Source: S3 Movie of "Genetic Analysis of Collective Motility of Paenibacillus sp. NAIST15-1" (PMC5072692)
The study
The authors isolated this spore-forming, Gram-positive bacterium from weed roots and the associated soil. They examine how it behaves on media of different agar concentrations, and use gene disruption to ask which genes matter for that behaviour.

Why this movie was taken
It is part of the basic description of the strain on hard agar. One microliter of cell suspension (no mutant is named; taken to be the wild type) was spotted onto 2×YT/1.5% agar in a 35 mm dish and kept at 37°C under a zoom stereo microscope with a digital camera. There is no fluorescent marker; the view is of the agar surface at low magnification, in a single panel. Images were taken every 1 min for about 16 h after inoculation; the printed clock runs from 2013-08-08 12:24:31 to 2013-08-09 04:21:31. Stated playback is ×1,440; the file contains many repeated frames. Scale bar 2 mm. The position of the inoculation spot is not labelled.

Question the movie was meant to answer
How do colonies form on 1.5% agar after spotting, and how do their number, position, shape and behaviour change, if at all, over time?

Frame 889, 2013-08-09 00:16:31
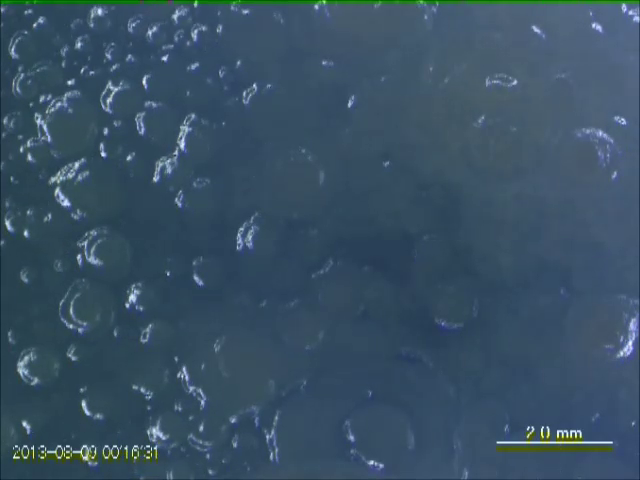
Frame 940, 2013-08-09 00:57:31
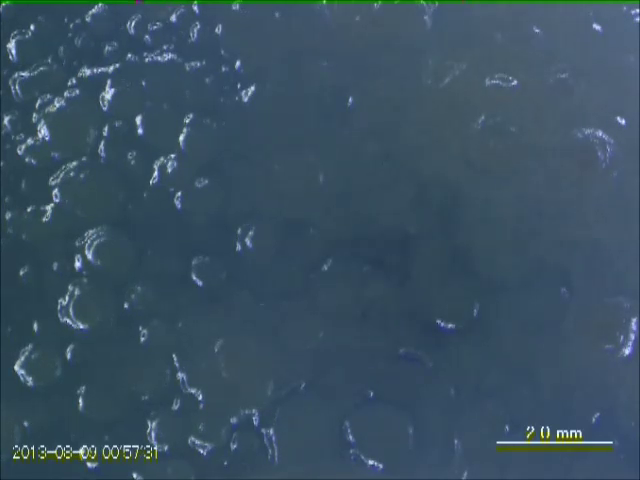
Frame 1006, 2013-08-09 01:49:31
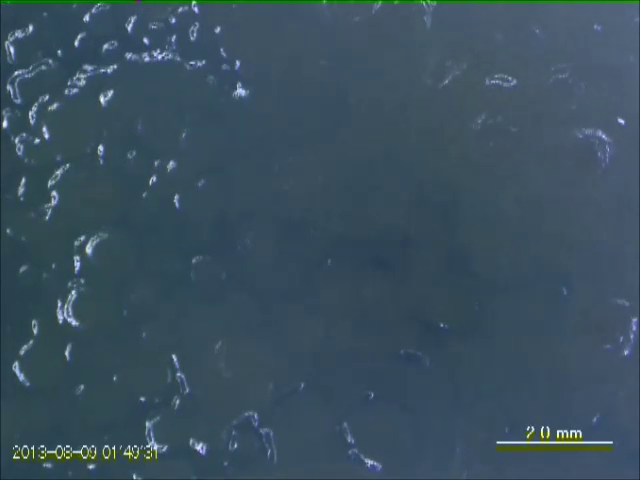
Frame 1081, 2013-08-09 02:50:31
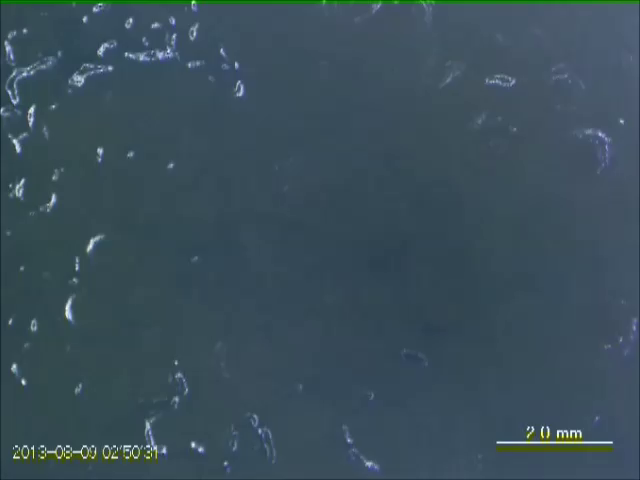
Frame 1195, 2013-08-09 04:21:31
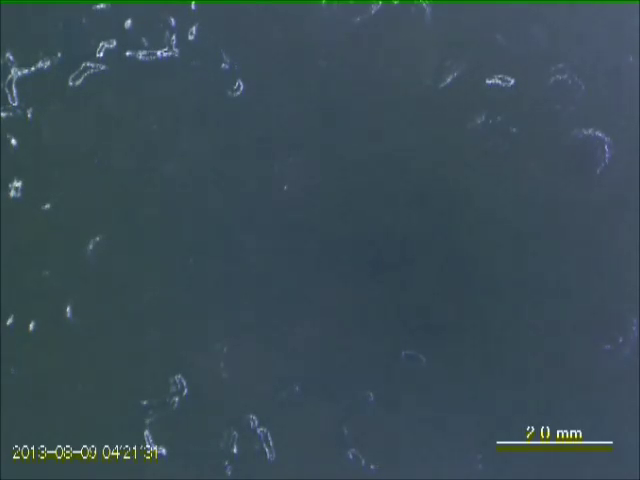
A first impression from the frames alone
Relief comes back in the oldest part of the swarm while the rest of the field is still levelling. The notes describe steady levelling to the end, but the contact sheets suggest a local exception. A slanting streak beside the largest dome's site, barely detectable in frames 853-887, is visible from about frame 922 and clearer by 1195. Scattered glints and a faint curved outline return over the former vortex that had covered a microcolony. A broken arc on the other side of the dome appears longer in frames 1092-1195 than in 956. No group arrives. Inference: the quiet layer may be shrinking or drying over older, denser vortex bodies, wrinkling as matrix forms, or draping over grooves left in the agar. The marks lie on old vortex sites, so the final layer may keep a physical memory of the circling phase.

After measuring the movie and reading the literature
Small fixed glints reappear on settled swarm
After moving bacterial colonies merged and flattened, a few small fixed glints slowly built up where they were first placed and at a few spots elsewhere, while the total relief kept falling; whether they mark the earlier swirling colonies cannot be told from this one movie.

Two limits come first. The tests that would settle the cause, surface profiling and rinsing off the cells, cannot be done on a movie, and no second hours-long movie exists. And relief as a whole did not return: summed over the inoculum footprint, glint contrast fell from 1.78 to 0.60 without rising.

What did happen is small and real. By frame 785 the colonies that had wandered and spun at the inoculation site had largely merged into a smooth layer. From about frame 845 a slanting streak formed west of the old dome, climbing from about zero to 11 grey levels, against 0 +/- 0.15 for the same shape on quiet surface. East of the dome, an arc that had faded to 47 bright pixels grew to 208. Both stayed in place, and no arriving group is seen in the sampled frames. The burnt-in scale bar was constant, so display changes are not the cause. The glints over the vortex that had swallowed microcolonies mostly persisted; only small pieces rose.

Counting every mark present at the end gives 61, of which 25 are static and 18 of those renewed. Nine of 18 are in the footprint; nine are elsewhere, including five in the upper left, where gaps were still closing. The nine in the footprint are pieces of about four features. Renewal is therefore denser there than in the quiet rest, but not unique to it.

Does the layer remember its vortices? The evidence is mixed. Eight of nine renewed footprint marks lie on more rim-rich ground than the median shifted position, but only one of nine passes the 95th percentile. Moved together, they reach the 97th-98th percentile when rim history runs to frame 700 or 760, but only the 92nd-93rd when it stops earlier, excluding glints about to fade. The streak, the strongest mark, is at the 31st alone. This is suggestive, not shown, and I withdraw my earlier statement that the test simply failed.

The likelier reading, also inferred, is ordinary settling: through water loss, matrix or growth, a few fixed slopes start to reflect the lamp while the rest flattens. Height and humidity were never measured.

The paper stops at static round colonies; the text passages and the figures viewed (1, 2, 4, 9, S6, S10, S13) do not show these marks. Relief templated by earlier dense swarm islands is known in B. subtilis, and P. vortex colonies are known to have troughs and peaks. What is left is a minor case in one movie.

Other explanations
(a) Imprint of vortices (denser bodies or agar grooves showing through), about 0.2.
For: 8 of 9 renewed footprint marks exceed the median of a local shift null (median percentile 0.83). Shifting the nine together gives the 97th-98th percentile with history frames 273-700 or 273-760; without the streak pieces 98.5-99th. Persisting marks sit on old rims: 4 of 7 above the 95th percentile.
Against: only 1 of 9 individually exceeds 0.95. The history counted to frames 700-760 includes late glints just before fading; ending it at 615, or using 379-569, gives only the 92nd-93rd percentile. The streak, the strongest mark, is at 0.31 alone and its three-piece group at 0.75-0.87; the arc group at 0.75-0.87. Windows were tried several ways, without correction. Rinsing and profiling, the decisive tests, cannot be run.

(b) Matrix-driven wrinkling, about 0.12. For: old, dense zone; static. Against: isolated short marks, about 16 h; no matrix stain.

(c) Last seams or gaps closing, about 0.12. For: upper-left marks are narrowing gaps; a glint left of the streak dwindles as the streak appears. Against: the streak grows.

(d) Lighting, exposure or clearing haze, about 0.05. NE background blue falls 115 to 95, but the scale bar is constant and neighbouring glints change in opposite directions.

(e) Compression noise, about 0.01.

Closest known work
Nearest opened: PMC7963483 (passages), B. subtilis swarm to wrinkled biofilm, with relief templated by earlier multilayer islands. Same idea that dense swarm sites foreshadow later relief; differs in species, kanamycin or barrier stress, and 36-40 h timescale.
PMC2268691 (passages): P. vortex rotating colonies on 1.5% agar have depressions, troughs and peaks; elongated cells under mitomycin C sometimes follow agar tracks of unresolved origin. No late return of relief.
PMC9200279 (passages): swarm-to-biofilm through stationary aggregates; no surface relief.
PMC6491038 (passages): thin-film theory of swarms and biofilms.
PMC5072692: source paper; does not mention the marks.
Abstract only, not opened: PMC5253354 (furrows under twitching biofilms), PMC5863959 (cell death and wrinkles).
Left as new: only the small, late, static glints after levelling in this strain, in one movie.

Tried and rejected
- Background-normalised contrast replaced by raw contrast, because the falling background inflated the fixed scale bar.
- Exposure change: rejected, scale bar constant.
- Compression noise: rejected by shifted-mask null.
- Zone-wide return of relief: rejected.
- Inoculum-drop edge: most marks lie inside rather than along it (by eye).
- My own earlier verdict that the rim overlay failed: withdrawn. It rested on three marks; all nine pooled are suggestive but window-dependent.

